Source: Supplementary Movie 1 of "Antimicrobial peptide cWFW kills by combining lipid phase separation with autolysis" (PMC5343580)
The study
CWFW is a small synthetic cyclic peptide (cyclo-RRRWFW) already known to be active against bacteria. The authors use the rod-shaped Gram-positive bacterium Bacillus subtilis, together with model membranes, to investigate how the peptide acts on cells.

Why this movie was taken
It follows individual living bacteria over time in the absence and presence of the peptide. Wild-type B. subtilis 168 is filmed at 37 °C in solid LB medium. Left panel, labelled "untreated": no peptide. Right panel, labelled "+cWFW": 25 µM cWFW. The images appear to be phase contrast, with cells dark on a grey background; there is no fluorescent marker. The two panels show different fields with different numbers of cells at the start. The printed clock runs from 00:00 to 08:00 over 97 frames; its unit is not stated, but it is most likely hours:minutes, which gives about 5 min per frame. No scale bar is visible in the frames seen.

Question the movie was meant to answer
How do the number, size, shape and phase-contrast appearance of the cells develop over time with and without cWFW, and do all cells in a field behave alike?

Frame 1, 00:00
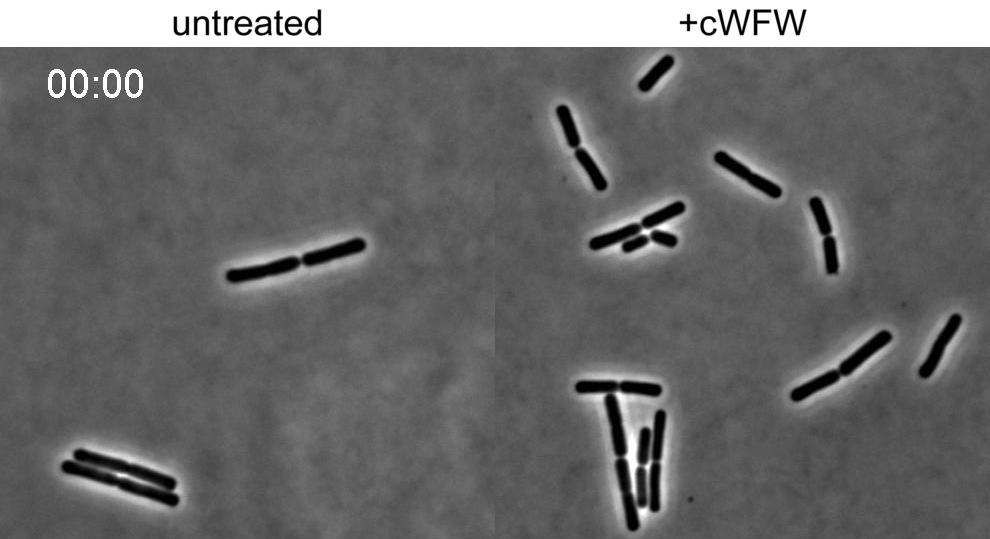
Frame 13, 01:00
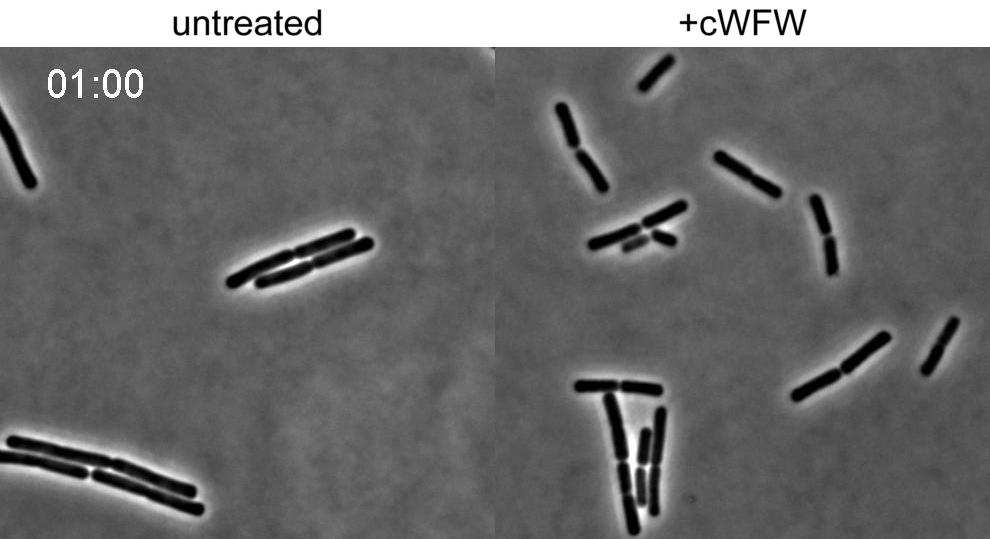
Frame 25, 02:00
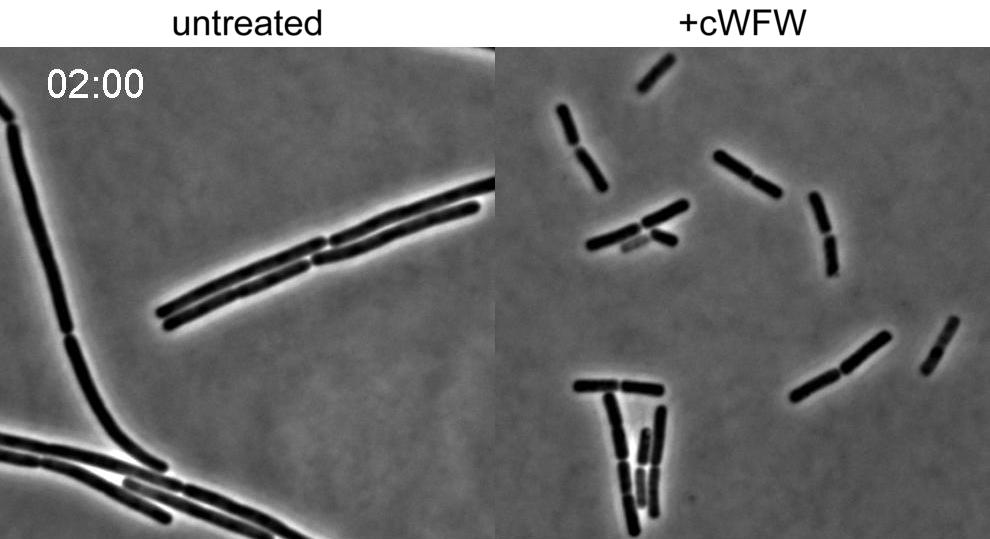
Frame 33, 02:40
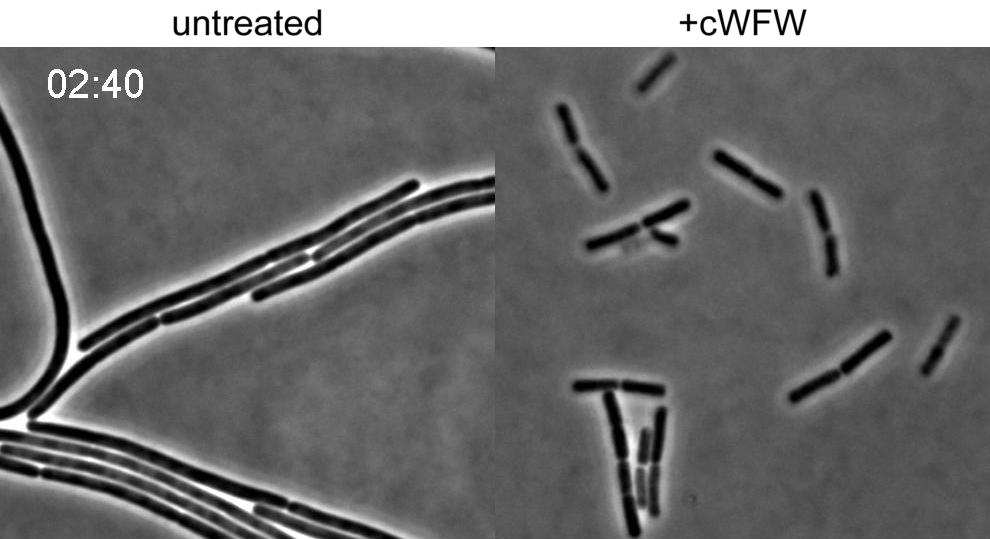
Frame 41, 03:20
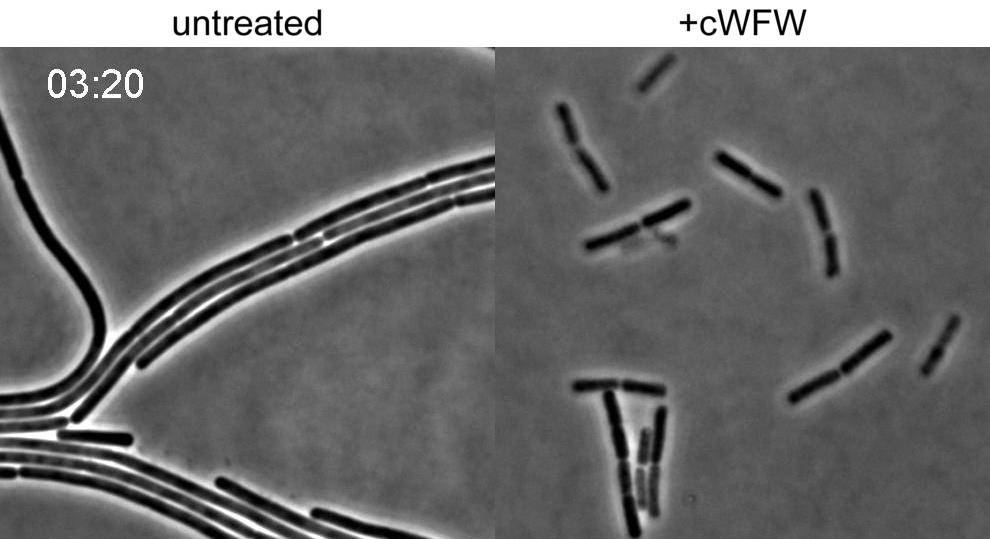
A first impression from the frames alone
Linked, probably sister cells lose density at very different times. Seen: in one linked pair, one cell is still very dark at 08:00 while its partner is grey. In the long pair of the small cluster, one cell stays black until about 05:10 and then greys. Linked neighbours share focus, local peptide dose and probably recent ancestry, so neither focus nor peptide diffusion easily explains the difference. Inference: fate may depend on a cell-specific state such as peptide load, membrane domains, autolysin level or cell-cycle stage. In this species sisters can differ in autolysin and SigD state. All cells share the arrest, so arrest and density loss look separable.

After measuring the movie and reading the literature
A few joined cells fade hours apart
In one field of Bacillus cells stopped by the peptide cWFW, 3 of 12 joined pairs end with one black and one grey cell, yet joined cells overall fade more alike than randomly paired cells do.

Bacillus subtilis cells stopped by cWFW slowly lose their dark phase-contrast appearance. The first reader noted that linked, probably sister, cells can do so at very different times.

What cannot be tested comes first. There is one treated field and no other movie, no marker of viability, permeability, peptide or autolysin, and no lineage before the first frame. Sisterhood is assumed; three of the pairs, including the isolated black and grey one, show no clear constriction at frame 1. Cause is therefore untested.

What is seen is real. Of 12 pairs traced, 3 end with one dark and one grey cell: 88 against 56, 86 against 27, and 85 against 62 on a scale where 90 is black. In the long pair of the small cluster, one cell indeed stays black until about 05:10, 1.6 h after its partner began to fade, but the two end alike. The field does not drift, and in two of the pairs the darkness changes sharply near the middle, so focus is an unlikely main cause.

The emphasis of the finding does not hold. Linked cells fade more alike than randomly paired cells: the mean contrast gap is 12.2 against 20.5 (P 0.007), and 11.2 against 17.0 without the doubtful pairs (P 0.035). Dark and grey partners are no more common than chance. Onset gaps depend on the threshold: 7 of 12 pairs lie within 1.6 h at one level, only 2 of 12 at a lower one. The reader's refuting condition, pairs fading at correlated times, is thus partly met.

'Black' does not mean unchanged: the display is clipped, and the lasting black cell of the isolated pair loses two thirds of its clipped area. Whether any cell escapes loss is unknown.

The likeliest account is a shared pair tendency plus compartment-specific scatter while autolysins act on walls that are no longer being built. The paper shows that bulk lysis needs LytCDEF; the link to each compartment is inferred. Initial length does not predict onset. Non-linked neighbours are not alike, but this comparison is weak (P 0.12).

The paper uses the movie only to show lysis; its lysis section, Discussion, Figs. 4-6 and Supplementary Figs. 1-2 say nothing of pair timing. Variable timing between cells under a peptide is known for LL37 in E. coli, and sibling divergence with lysis for B. subtilis ytr mutants. This is a small new case of a known kind.

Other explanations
1. A specific cell state (SigD/autolysin level, peptide load, membrane domains, cell-cycle stage) sets the time: untested. Initial length does not predict onset (rho 0.12, P 0.56). About 20%.
2. Shared local surroundings explain the pair resemblance and chance the rest: non-linked cells within 50 px are not alike (16 pairs, mean gap 31.3; shuffled labels 26.5; P of a gap this large 0.12), so no evidence for shared position; but clusters are few. About 15%.
3. Focus or tilt: no drift, change near pair centre, H2's outer halo stable (72 to 70). C's halos do fall and a pair can bend at its junction. About 7%.
4. Clipping hides early loss and stretches onset times; it cannot give final values of 88 vs 56, 86 vs 27, 85 vs 62. About 5% as main cause.
5. Crowding shields some cells: palest (I1, I2) and darkest (H1, H2, J1) cells share the lower cluster, and C1 is dark in isolation. About 3%.
Separately, the pairs may not be true sisters; this weakens the word, not the observation.

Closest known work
Nearest: PMC6298785 (opened in passages), LL37 in E. coli: translocation times spread by about 30 min among cells in the same environment, linked to cell cycle and size. Same: timing scatter under a peptide. Differs: species, peptide, readout; no sister-pair test in passages read.
PMC13729185 (opened in passages): B. subtilis ytr mutants; small cells arise from growing siblings and subpopulations lyse. Same species, sibling divergence, lysis. Differs: mutants, no peptide.
PMC13420454 (preprint, opened in passages): considerable cell-to-cell variability in timing for some of 18 peptides or mimics, E. coli.
PMC4729933 (opened in passages): prodigiosin, autolysin-dependent lysis in B. subtilis; no pair timing.
PMC4398456 (opened in passages): labelled cWFW at midcell, poles and, in some cells, sub-polar; no fate tracking in passages read.
PMC8372035 (opened in passages): beta-lactam lysis of single E. coli cells; no sister comparison found.
PMC5343580: source, opened.
PMC3543457: abstract only; heterogeneous LiaFSR response to bacitracin in B. subtilis.
Left as new: only a small description of linked-pair fading times under cWFW (3 of 12 dark/grey, with pair resemblance).

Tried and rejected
Went against my first reading: (a) 'most pairs fade within about 1.5 h' holds at contrast 80 (7 of 12 within 1.6 h) but not at 60 (2 of 12), so I dropped it as a general statement; (b) 'non-linked neighbours differ more than linked ones, so position is irrelevant' is weakened: neighbours are no more different than shuffled labels at P 0.12; the earlier 4.7 vs 2.6 h counted reciprocal pairs twice; (c) linkage at frame 1 is not visible for C, F and H1/H2.
Rejected: drift; length as predictor; excess of discordant pairs over random; 'black means intact' (clipping).
The untreated panel is no matched control: cells in sheets also look grey from crowding, and I viewed it without tracing pairs.

